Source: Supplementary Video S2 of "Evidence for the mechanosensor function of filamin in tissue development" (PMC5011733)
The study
The authors alter the mechanosensor region (MSR) of Cheerio, a protein that cross-links actin, in the fly's own gene, so that the region needs less force to open (open), more force (closed), or is missing. They test what this does in the ovary, where Cheerio sits on ring canals, the actin-rich rings through which nurse cells pass cytoplasm to the oocyte.

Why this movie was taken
It is one of four matching photobleaching (FRAP) movies: normal, open, closed and deleted MSR. This one is from a fly homozygous for the open MSR. It shows one ring canal in a dissected, living egg chamber (stage 4 in the FRAP analysis). The only signal, in grey, is GFP-tagged Cheerio. Each frame is a maximum projection of a confocal z-stack. A small sector of the ring was bleached with a 405 nm laser after the first frame (-30 s); frames follow every 30 s to 900 s (printed clock). No scale bar.

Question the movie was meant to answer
Does Cheerio-GFP fluorescence return to the bleached sector over 15 min, and if so how much and how fast?

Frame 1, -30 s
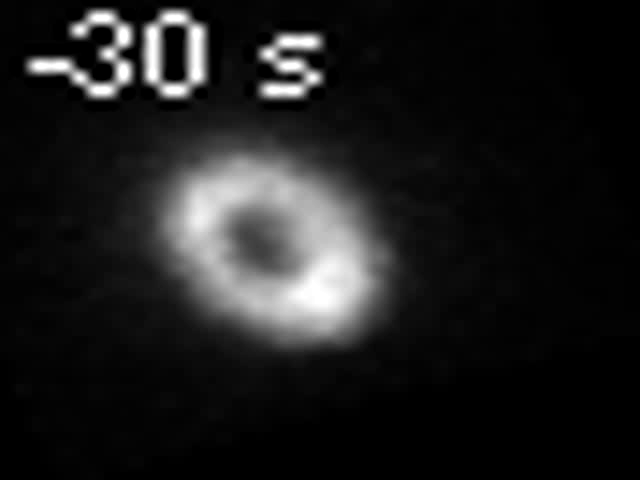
A ring canal is a stable intercellular bridge left when a germline cell division stops short of complete cytokinesis. Actin filaments line its rim and support the opening through which nurse cells supply the oocyte with cytoplasm, while the ring itself grows by adding and remodelling actin. Cheerio, the fly filamin, dimerises and cross-links these filaments. In its mechanosensor region, neighbouring immunoglobulin-like domains mask binding sites for partner proteins until force pulls them apart. The open mutation lowers that force, so more sites should be exposed at any given tension, which could tether Cheerio more firmly to the ring.

Bleaching will test this: recovery requires unbleached Cheerio to come in from the cytoplasm or from the rest of the ring, while bleached molecules leave.

Before bleaching, open-MSR Cheerio is strongly concentrated in an unbroken ring around a dimmer lumen, with little signal in the surrounding cytoplasm, so the mutant protein still localises to the canal. The oval outline and brighter opposite ends probably reflect a tilted ring, with more labelled rim stacked in projection there, although one end is clearly brighter and may hold more Cheerio. A single frame shows where Cheerio is, not how fast it exchanges.

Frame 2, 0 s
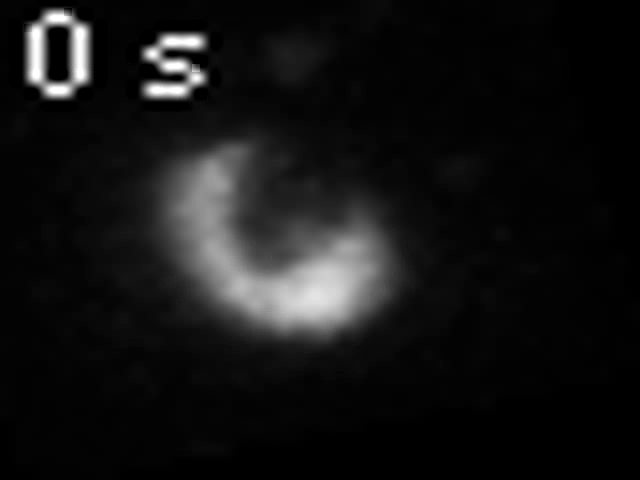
The ring has lost fluorescent Cheerio from one sector because the laser destroyed the GFP there. The Cheerio molecules and the actin they bind are presumably still in place, so the dark gap marks unlabelled protein rather than a broken canal. The gap takes up between a quarter and a third of the visible rim. Its middle keeps only about 15% of the surviving arc's brightness, which is still several times brighter than the distant cytoplasm. That remainder is probably incompletely bleached rim plus blur from the arc, and it is the zero point from which recovery must be judged.

The gap's edges are fairly distinct, and the surviving Cheerio has not visibly spread into it. Most open-MSR Cheerio therefore seems to be held in place on the seconds scale, as expected of a cross-linker bound to actin, though slower exchange remains possible.

The unbleached arc is also dimmer, by roughly 10-15% along its middle and more near the gap, probably from stray bleaching light or a small focus shift; recovery should be judged relative to this arc. Its brighter end is still the brightest, so that unevenness was not a passing fluctuation, though tilt could still explain it.

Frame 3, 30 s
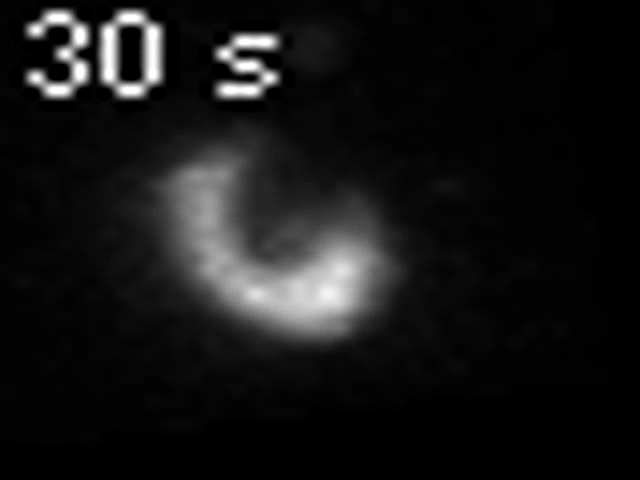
Open-MSR Cheerio has hardly exchanged in the first 30 s: the middle of the bleached sector is still at about 15% of the arc's brightness, as it was just after the pulse, and the unbleached Cheerio still ends at about the same places on the rim. A faint haze lies at both ends of the arc, but it is too weak and blurred to count as recovery.

Protein the size of Cheerio, if free in the cytoplasm, should diffuse across a ring canal within seconds. Delivery is therefore unlikely to be the main limit. More likely, bleached molecules still occupy most binding sites on the actin and leave slowly. Nor does Cheerio slide visibly along the rim from the unbleached arc.

Small bright spots now stand out in that arc, but detector noise or a slight focus change could produce them as easily as local concentrations of Cheerio. Slow release fits the open mutation's expected effect. The matching normal ring also regains nothing measurable in its first 30 s, so this early stability is not special to the mutant.

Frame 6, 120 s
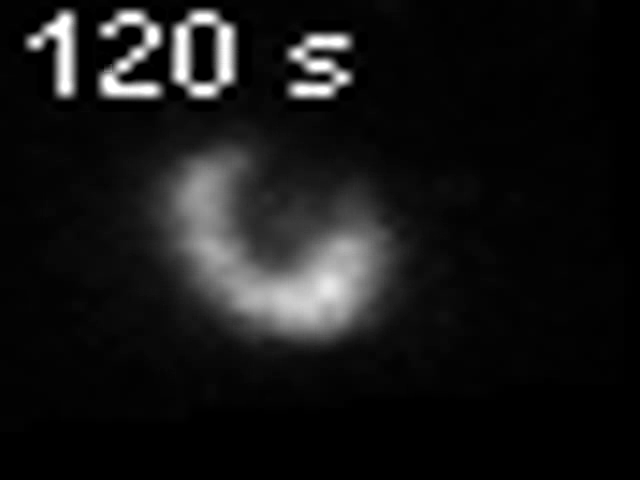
Open-MSR Cheerio still shows no clear exchange two minutes after bleaching. Allowing for the light left after the pulse, the bleached sector has regained only about 5% of its lost signal, which is within the scatter between frames, and the unbleached Cheerio keeps roughly the same two boundaries. The faint haze at those ends shifts between frames without steadily advancing, so neither binding from the cytoplasm nor spreading along the rim is established. Any quickly exchanging fraction must therefore be small, and most molecules probably stay bound for minutes or longer.

The actin itself need not be equally static: earlier photobleaching work found that ring canal actin can turn over within minutes. Cheerio might stay put because each dimer holds several contacts, to filaments and perhaps to partners at the exposed MSR sites, so losing one contact does not release it. This movie cannot separate those anchors. In the matching ring whose Cheerio lacks the MSR, however, about a fifth of the signal has already returned, so the region does seem to contribute to the hold.

The bright spots in the unbleached arc change from frame to frame, so noise or focus is likelier than lasting concentrations of Cheerio. The broad brighter end does persist.

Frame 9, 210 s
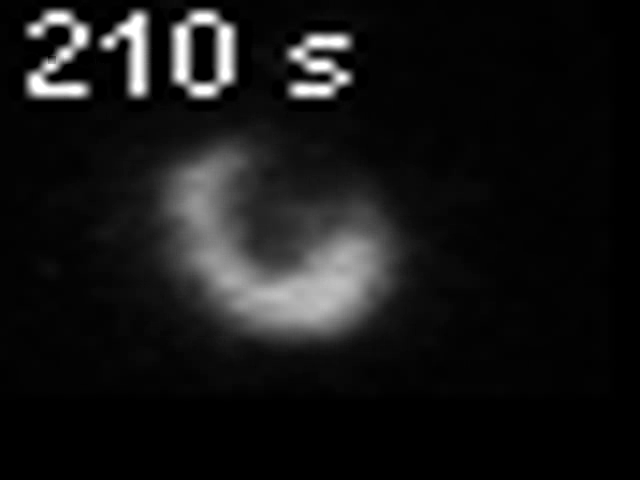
Open-MSR Cheerio remains locked in place three and a half minutes after bleaching. The bleached sector has regained only about 5% of its lost signal, and the haze at its edges varies without filling in. The unbleached arc keeps its two ends in about the same places, so Cheerio is neither mixing along the rim nor being carried around it by any visible flow of the actin network.

Net growth of the ring would not be expected to refill the gap this soon: ring canals enlarge over many hours to days, so little new Cheerio should be added in minutes. Recovery on this scale would have to come mainly from bound molecules swapping out, and that remains barely detectable.

The arc has lost about 10% of its brightness since just after the pulse, in a downward trend with small ups and downs between frames. With no matching gain in the gap, bleaching by repeated imaging explains this better than Cheerio moving from one part of the ring to another.

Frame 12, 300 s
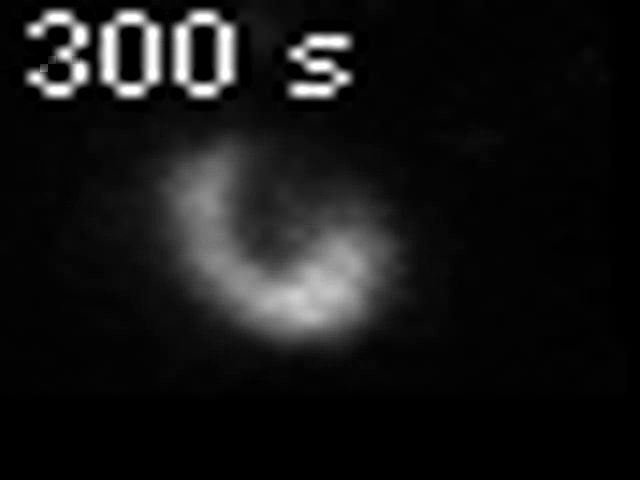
Five minutes after bleaching, open-MSR Cheerio still shows no clear turnover: even in this blurred frame the bleached sector has regained only about a tenth of its lost signal. The haze beside the brighter end is broader and softer now, but the arc is blurred too, so focus or a slight tilt explains it better than new binding.

The wait now sets a useful limit. If half the bound Cheerio were replaced by fluorescent molecules every five minutes, the gap should by now be roughly half as bright as the surviving arc, or somewhat less if bleached molecules rebind. It is far dimmer, so most molecules probably stay bound much longer than five minutes.

A sparse cytoplasmic pool would not by itself hide faster exchange: if the ring is near steady state, binding balances release, so slow release is the stronger explanation. The matching rings support a role for the MSR. By five minutes the closed-MSR and deleted-MSR rings have each regained about a third of their signal, while the normal ring has regained less than a tenth, much like this one.

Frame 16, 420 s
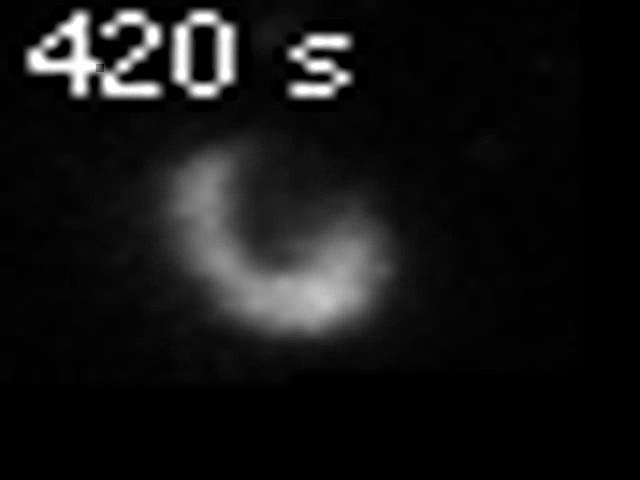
Open-MSR Cheerio remains held in place seven minutes after bleaching. The bleached sector has regained at most a few percent of its lost signal, and the surviving Cheerio ends at about the same places on the rim. The haze beside the brighter end narrows and returns between frames instead of advancing, which supports a focus or tilt effect over new binding.

If the gap has regained less than 15%, as measured, and Cheerio exchanges as a single population, its half-time on the ring would exceed about 30 minutes. A small faster fraction could be hidden in the haze.

Slow release is not the only possible reason. The 405 nm pulse might have damaged or cross-linked the actin locally, blocking exchange there. But the rest of this ring shows no visible distortion, and in the matching closed-MSR and deleted-MSR movies the bleached sectors have by now regained about a third and half of their signal. If they received a similar pulse, laser damage alone does not stop Cheerio exchanging.

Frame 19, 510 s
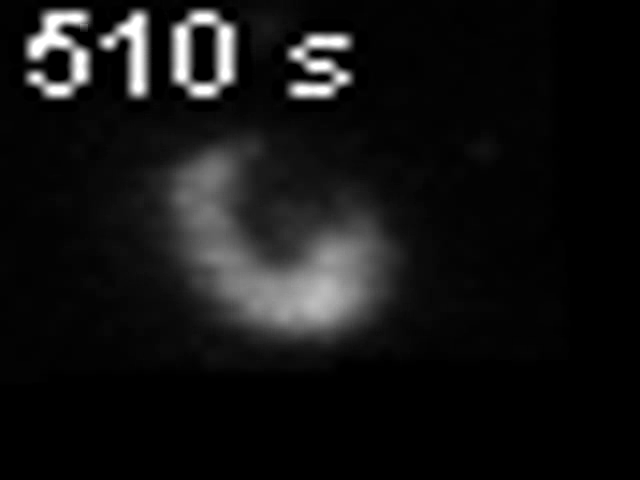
Open-MSR Cheerio still shows no clear exchange after eight and a half minutes. The middle of the bleached sector has regained only about 5% of its lost signal, and the surviving Cheerio keeps its broad brighter end. At the dimmer end, a faint tip now reaches slightly farther into the gap. This could be a little Cheerio binding or creeping along the rim, but the tip is no larger than earlier edge flicker and the other end has not advanced with it, so a small tilt or focus change is at least as likely. It would have to persist and lengthen to count as recovery.

If the gap has regained less than 15%, the single-population half-time rises to more than about 36 minutes. Such long-lived cross-links could probably help the rim keep its organisation while individual actin filaments turn over, though this movie does not show the actin.

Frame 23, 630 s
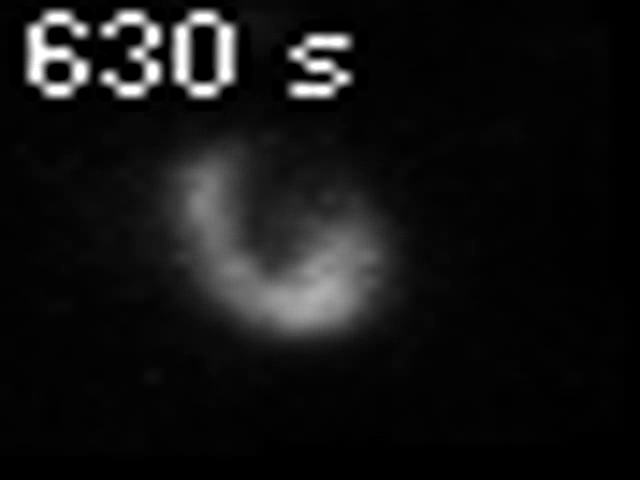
Open-MSR Cheerio still shows no clear turnover ten and a half minutes after bleaching. The faint tip at the dimmer end of the arc has not lengthened: it weakened within 30 s and that end is now blunt, so the tip was probably focus or tilt, not binding or creep along the rim. The haze at the brighter end also comes and goes. The middle of the bleached sector stands at a little under a tenth of its lost signal, slightly more than before when set against the arc, but mainly because the arc has dimmed while the gap has not; the gap itself is no brighter than just after the pulse.

If the gap has regained less than 15%, the single-population half-time exceeds about 45 minutes. That is only a lower limit, and it need not mean permanent attachment. Because ring canals enlarge over hours to days, even Cheerio that releases this slowly could probably rearrange its cross-links as the ring grows, while holding the rim together on the scale of minutes.

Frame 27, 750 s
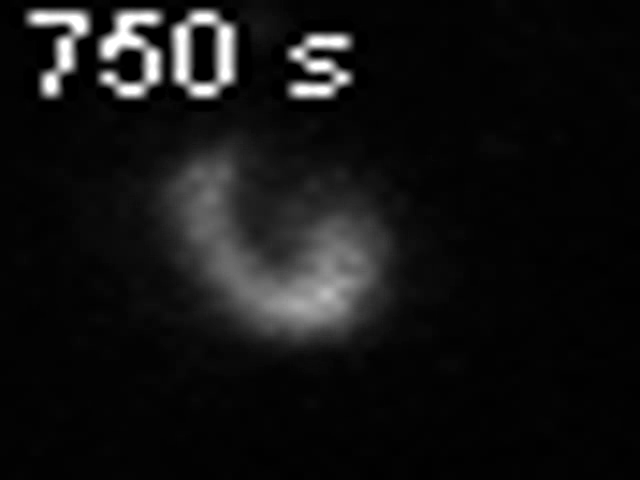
Open-MSR Cheerio shows at most slight turnover twelve and a half minutes after bleaching. The middle of the bleached sector has regained about a tenth of its lost signal. A thin wisp curved into the gap from the dimmer end at 690 s but did not last. At the brighter end, the haze has kept its brightness while the arc has dimmed, so the edge of the labelled rim, judged relative to the arc, now lies about 10 degrees farther into the gap. A little slow binding could do this, but so could a small tilt, since the dimmer end has not advanced. With less than 15% regained, the single-population half-time exceeds about 53 minutes.

The surviving arc has become grainier and has lost about a third of its brightness. If repeated imaging is bleaching its GFP, those molecules are apparently not being fully replaced by fresh Cheerio from the cytoplasm either. That hints at slow exchange around the whole rim, which makes local damage from the 405 nm pulse a less likely sole cause of the dark gap. The matching rings fit: the normal arc dims about as much, while the closed and deleted arcs, whose Cheerio exchanges faster, dim far less. Differences in imaging light or focus between movies could contribute.

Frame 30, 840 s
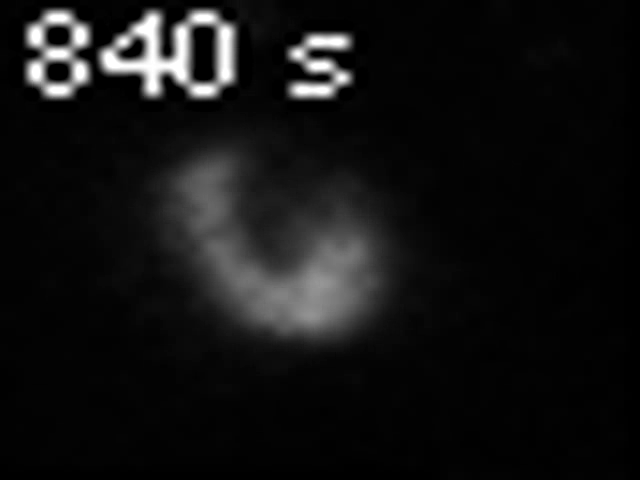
Open-MSR Cheerio still shows only slight turnover after 14 minutes. The middle of the bleached sector stands at about a tenth of its lost signal, and with less than 15% regained the single-population half-time exceeds about 60 minutes.

The weak haze beyond the brighter end has been in about the same place since 30 s and is no brighter now, so most of it probably comes from incompletely bleached rim or out-of-focus light. Relative to the dimming arc, however, it has been stronger since about 690 s, which leaves room for a little slow binding there. Its edge reached farthest into the gap at 810 s and has now slipped part of the way back, as a change of focus or tilt would allow, and the dimmer end has not moved with it.

The labelled arc has also kept its curvature and the gap has not widened. Had the laser cut the actin of a rim under tension, the ends would probably have sprung apart, so severing looks unlikely. Local cross-linking of proteins by the laser would leave the shape unchanged and remains possible.

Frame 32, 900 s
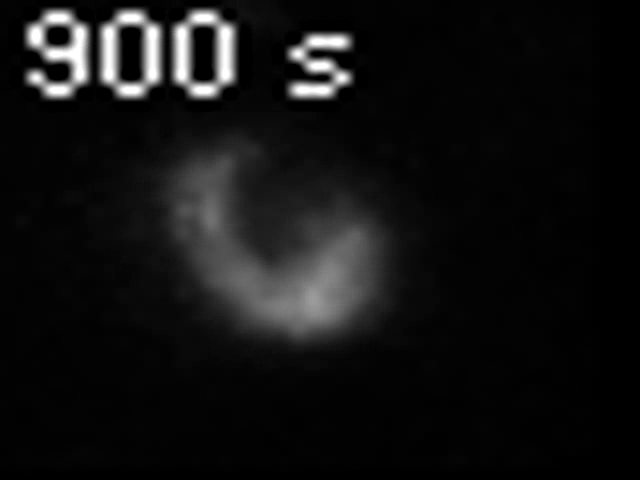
Open-MSR Cheerio ends the 15 min still largely held in place, so the movie's answer for this ring is little return: about a tenth of the lost signal, with part of that possibly blur. The surviving arc has lost about 40% of its brightness since the pulse but keeps its brighter end and its curve. A faint wisp reaches into the gap from the dimmer end again, much as at 510 and 690 s. Because it keeps reappearing without growing, it is probably partly bleached rim moving in and out of focus, although a small exchanging fraction could hide there.

With less than 15% regained, the single-population half-time exceeds about an hour. Cheerio thus behaves here as a long-lived component of the rim, probably held by several actin or partner contacts at once. Over the same 15 min the matching normal ring regains about a fifth to a quarter, the closed ring a little under half and the deleted ring nearly two thirds. Exchange is therefore slowest with the easily opened MSR and fastest without it, as expected if exposed MSR sites help to tether Cheerio. With one ring of each kind, the small difference between open and normal is only suggestive.

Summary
Ring canals are stable, actin-lined bridges through which nurse cells supply the oocyte. Cheerio dimers cross-link this actin, and the open MSR should expose partner-binding sites at lower force. At -30 s, open-MSR Cheerio formed a complete ring with little cytoplasmic signal, so the mutant protein still localises. Bleaching destroyed most of the GFP in a quarter to a third of the rim by 0 s, leaving about 15% of the arc's brightness and presumably leaving the dark Cheerio in place. Through 120, 420, 630 and 900 s, that sector stayed dim and its own brightness never rose clearly. Set against the dimming arc, it regained about 5% by 120 s and about a tenth by 900 s. Wisps at the dimmer end came and went; at the brighter end, the labelled edge lay slightly farther into the gap from about 690 s, through slow binding or tilt. Cheerio therefore exchanged little with the cytoplasm and did not spread appreciably along the rim. Slow release from several actin or partner contacts is the likeliest reason, and could keep the rim organised while actin filaments turn over. The arc lost about 40% of its brightness, probably through imaging bleaching, perhaps with focus drift.

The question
Cheerio fluorescence shows little return to the bleached sector over 15 min: about a tenth of what was lost, after allowing for residual light and arc dimming, and less than 15%. Compare 0 s with 420, 630 and 900 s, using -30 s for the intact ring. A single exchanging population would then have a half-time above about an hour; a small mobile fraction with the rest immobile fits as well, and the faint edge signal leaves the exact value uncertain. Measured the same way, the matching rings regained about a fifth to a quarter (normal), a little under half (closed) and nearly two thirds (deleted). This order fits the idea that exposed MSR sites help hold Cheerio on the ring. It rests on one ring per genotype, so the small gap between open and normal needs more rings.

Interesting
1. The unbleached arc dims by about 40% by 900 s. Imaging bleaching without full replacement would suggest slow Cheerio exchange around the whole rim. The matching arcs support this: the normal one dims by about a third, the closed and deleted ones, which recover faster, by much less. Confidence is moderate, because imaging light and focus may differ between movies. Imaging an unbleached ring at different frame intervals would separate loss per exposure from loss over time.

2. One end of the ring is brightest before bleaching and still at 900 s. Cheerio may be lastingly denser there, perhaps where actin is thicker. The persistence is fairly certain; the cause is not, since tilt could produce it. Face-on rings with actin and membrane markers would test it.

3. The gap does not widen. Its boundary at the dimmer end stays put and the one at the brighter end moves only about 10 degrees into the gap at most, arguing against severing and net flow around the rim. I am moderately confident. The arc's inner edge looks more angular at 630 and 900 s, which could be slight deformation or merely tilt. Two-colour FRAP of Cheerio and actin, with 3D imaging, would show whether the cross-linker outlasts its filaments and whether the rim deforms.

